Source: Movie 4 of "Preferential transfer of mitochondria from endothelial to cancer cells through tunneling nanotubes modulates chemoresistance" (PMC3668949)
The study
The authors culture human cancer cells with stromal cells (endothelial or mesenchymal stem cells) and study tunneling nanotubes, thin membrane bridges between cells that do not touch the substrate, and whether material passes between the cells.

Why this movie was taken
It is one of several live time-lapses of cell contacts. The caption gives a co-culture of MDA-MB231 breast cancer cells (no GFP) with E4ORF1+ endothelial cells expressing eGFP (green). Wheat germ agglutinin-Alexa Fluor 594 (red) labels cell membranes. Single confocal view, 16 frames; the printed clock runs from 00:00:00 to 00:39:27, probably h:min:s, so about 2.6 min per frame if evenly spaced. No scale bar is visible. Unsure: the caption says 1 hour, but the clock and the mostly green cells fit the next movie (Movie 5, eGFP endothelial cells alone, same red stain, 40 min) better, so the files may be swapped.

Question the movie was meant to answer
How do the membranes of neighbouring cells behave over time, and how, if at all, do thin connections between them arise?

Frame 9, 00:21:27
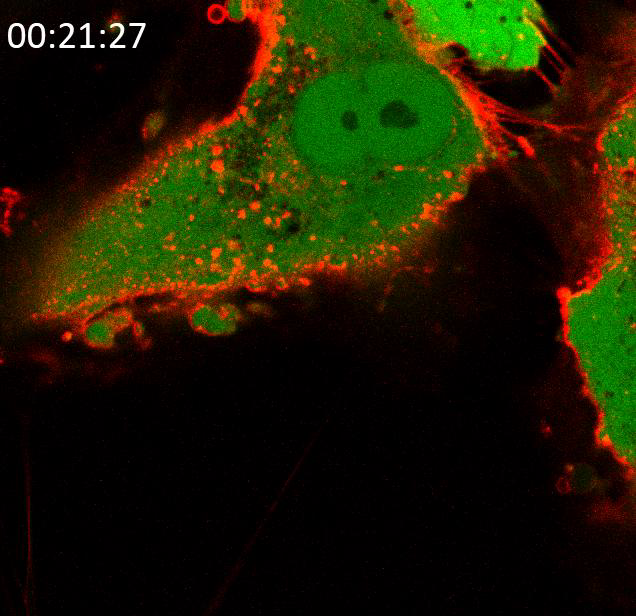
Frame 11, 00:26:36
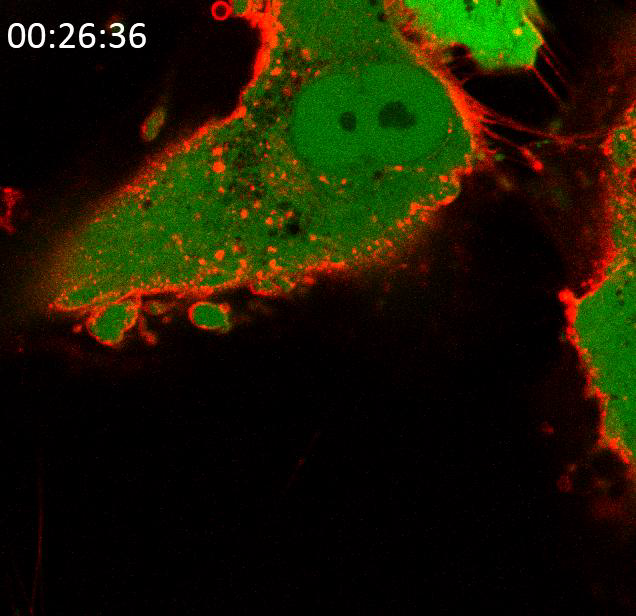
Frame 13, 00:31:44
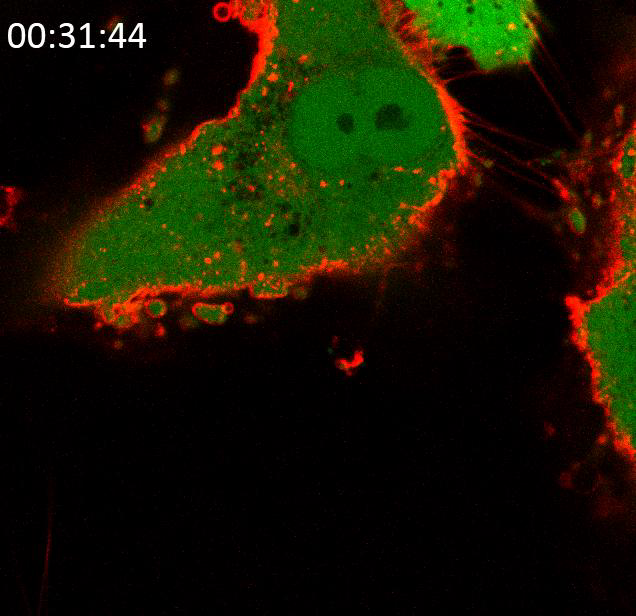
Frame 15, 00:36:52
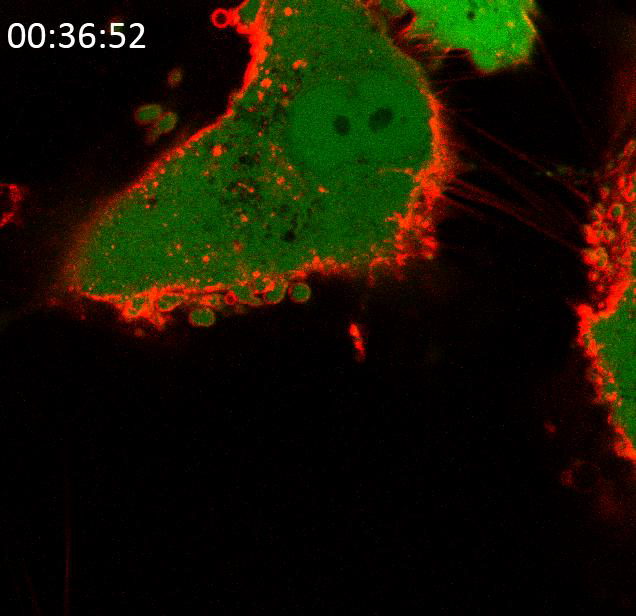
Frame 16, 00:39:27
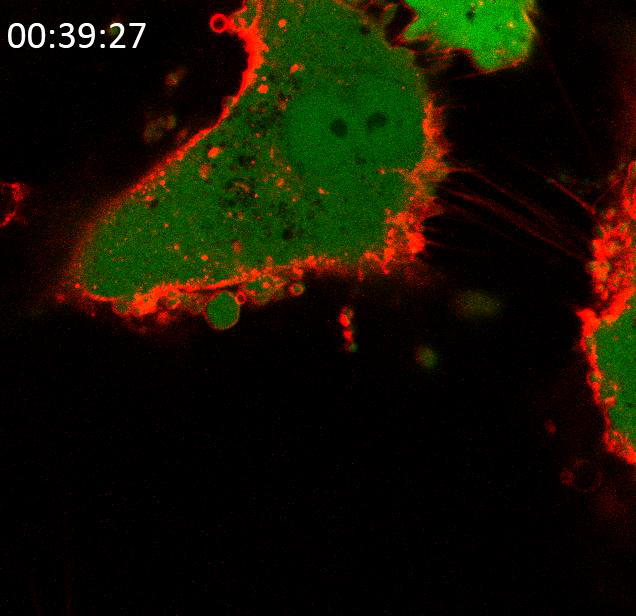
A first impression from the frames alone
A stretching row of eGFP specks with little lectin stain may mark a cytoplasm-containing bridge hidden among the membrane tethers. Seen: from about 00:18:52, small eGFP specks leave the contact corner, where greenish-yellow specks sat in earlier frames. The speck nearest the central cell follows its receding edge. Others stay mid-gap or shift toward the neighbour, so their spacing widens. By 00:34:18 they form a rough line across the gap that is offset from the strongest lectin-stained tethers. Inference: they act like material points on one stretching strand, perhaps a thin tube whose cytoplasm has collected into pearls between segments too thin to detect. The other tethers show no eGFP, so this is the best candidate here for a strand with cytoplasm inside. Separate blebs hung on several tethers would look similar.

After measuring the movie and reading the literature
Green specks between parting cells, perhaps separate blebs
In one movie of two green cells pulling apart, small green specks really are left in the gap and briefly line up, but only one of five gaps between neighbouring specks widens steadily, so they are more likely beads or blebs on several tethers than marks on one stretching tube.

What cannot be tested comes first. This is one row of six specks in one optical plane at 2.6 minutes per frame. Depth, continuity and refilling of a tube are out of reach, so no mechanism is shown.

As two endothelial cells separate, thin tethers remain between them. The first reader saw green specks in the gap and proposed cytoplasm pearled along one stretching strand. The specks are real: 40-97 grey levels over a background sd below 0.5, and much greener than ten bare tether segments. Two of six, A and B, come from a green bar at the contact corner; they part and B follows the retreating cell edge. The others first appear, or sharpen, in mid-gap.

Points on an evenly stretching strand should all spread. Only one of five neighbouring gaps does so throughout: B-C1, from 35 to 67 pixels. A-B stops, C2-D stays near 13-14, C1-C2 dips then recovers, and D-E jumps once. C1 and C2 drift mostly sideways while B moves with its cell.

The line test is mixed. In frames 12 and 13 the axis between B and C1 is greener than every parallel line, and about twice as red. In frames 11, 14 and 15 it is unremarkable. Segment by segment in frames 12-13, the red ridge lies off the axis near B and meets it toward C, and green near B is almost absent. I read this as separate oblique tethers, one reaching C from higher on the cell, but a faint uneven strand remains possible. The same kind of measurement finds green in all ten strand segments tested in file S7, though that movie has different display settings.

My best reading is cytoplasm-containing beads or blebs on several tethers (about 55%), supported by similar red-rimmed blebs nearby. Short unconnected beaded strands on each side are next (about 25%); one spanning tube is about 15%.

The source paper prints this movie as Fig 2D without marking the specks, reports GFP inside tubes (Fig 3A), and in file S7 arrows a GFP bead on a thinning strand, a clearer example. Figs 1, S1, S2 and S3 add no time-lapse of such a row. Swellings and pearls on stretched membrane tubes are established elsewhere. What is left as new is one unremarked, ambiguous row; the single-bridge interpretation is not supported.

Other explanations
1) One spanning, stretching tube (finder), about 15%. For: axis signal above all parallel lines in frames 12-13; brief line; a slack, uneven strand could straighten. Against: 4 of 5 gaps do not widen steadily; ridge off-axis near B; no axial excess in frames 14-15 (-0.9 to +0.9 level). The positive control works: strands in S7 give green excess 2.3-19.5 in 10 of 10 segments (green/red 0.09-0.32), but display settings differ, so a thinner or dimmer tube is not excluded.
2) Short beaded strands on each side, not joined (A-B; C-D-E), about 25%. For: A-B origin; C2-D spacing constant. Against: C1-C2 and D-E vary; no line resolved between them.
3) Noise, compression or bleed-through, <5%.
Cell damage or apoptosis could underlie any bleb reading and is untested. Nucleus G falls 128 to 75 over frames 4-16, so bleaching or focus change is also present.

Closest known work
Nearest: PMC3668949 (source, opened): file S7 arrows a GFP bead on a GFP strand between separating cells. Same label and system; differs in being one bead between an eGFP EC and a GFP-negative cell. Left as new: only an unmarked row of several specks between eGFP cells, with no shown connection.
PMC9950420 (passages opened): swellings on retraction fibres; a tension jump pearls pulled tubes. Different label, not a two-cell bridge.
PMC7018976 (passages opened): theory of beaded nanotubes, citing experimental pearling.
PMC6627088 (passages opened): review of 'gondola' bulges moving on tubes and actin-GFP exchange in T24 cells.
PMC4490561 (passages opened): GFP in beads-on-a-string protrusions of dying monocytes; similar look, other cause.
PMC9806176 (queried, no matching passage). Seen only as search abstracts: PMC5674152 (migrasomes on retraction fibres), PMC13237313 (cell dislodgement as a tube-forming mode).

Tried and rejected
Bleed-through and noise rejected. Uniform stretch rejected: 1 of 5 gaps widens throughout. Parallel-line test of the B-C1 axis: mixed, 2 of 5 frames positive, not used as a clean null. The positive control in S7 worked. Automatic bead detection in S7 was unreliable; the bead was followed by eye. Specks were linked by hand; C1-C2 centroids use overlapping windows and are the least certain.

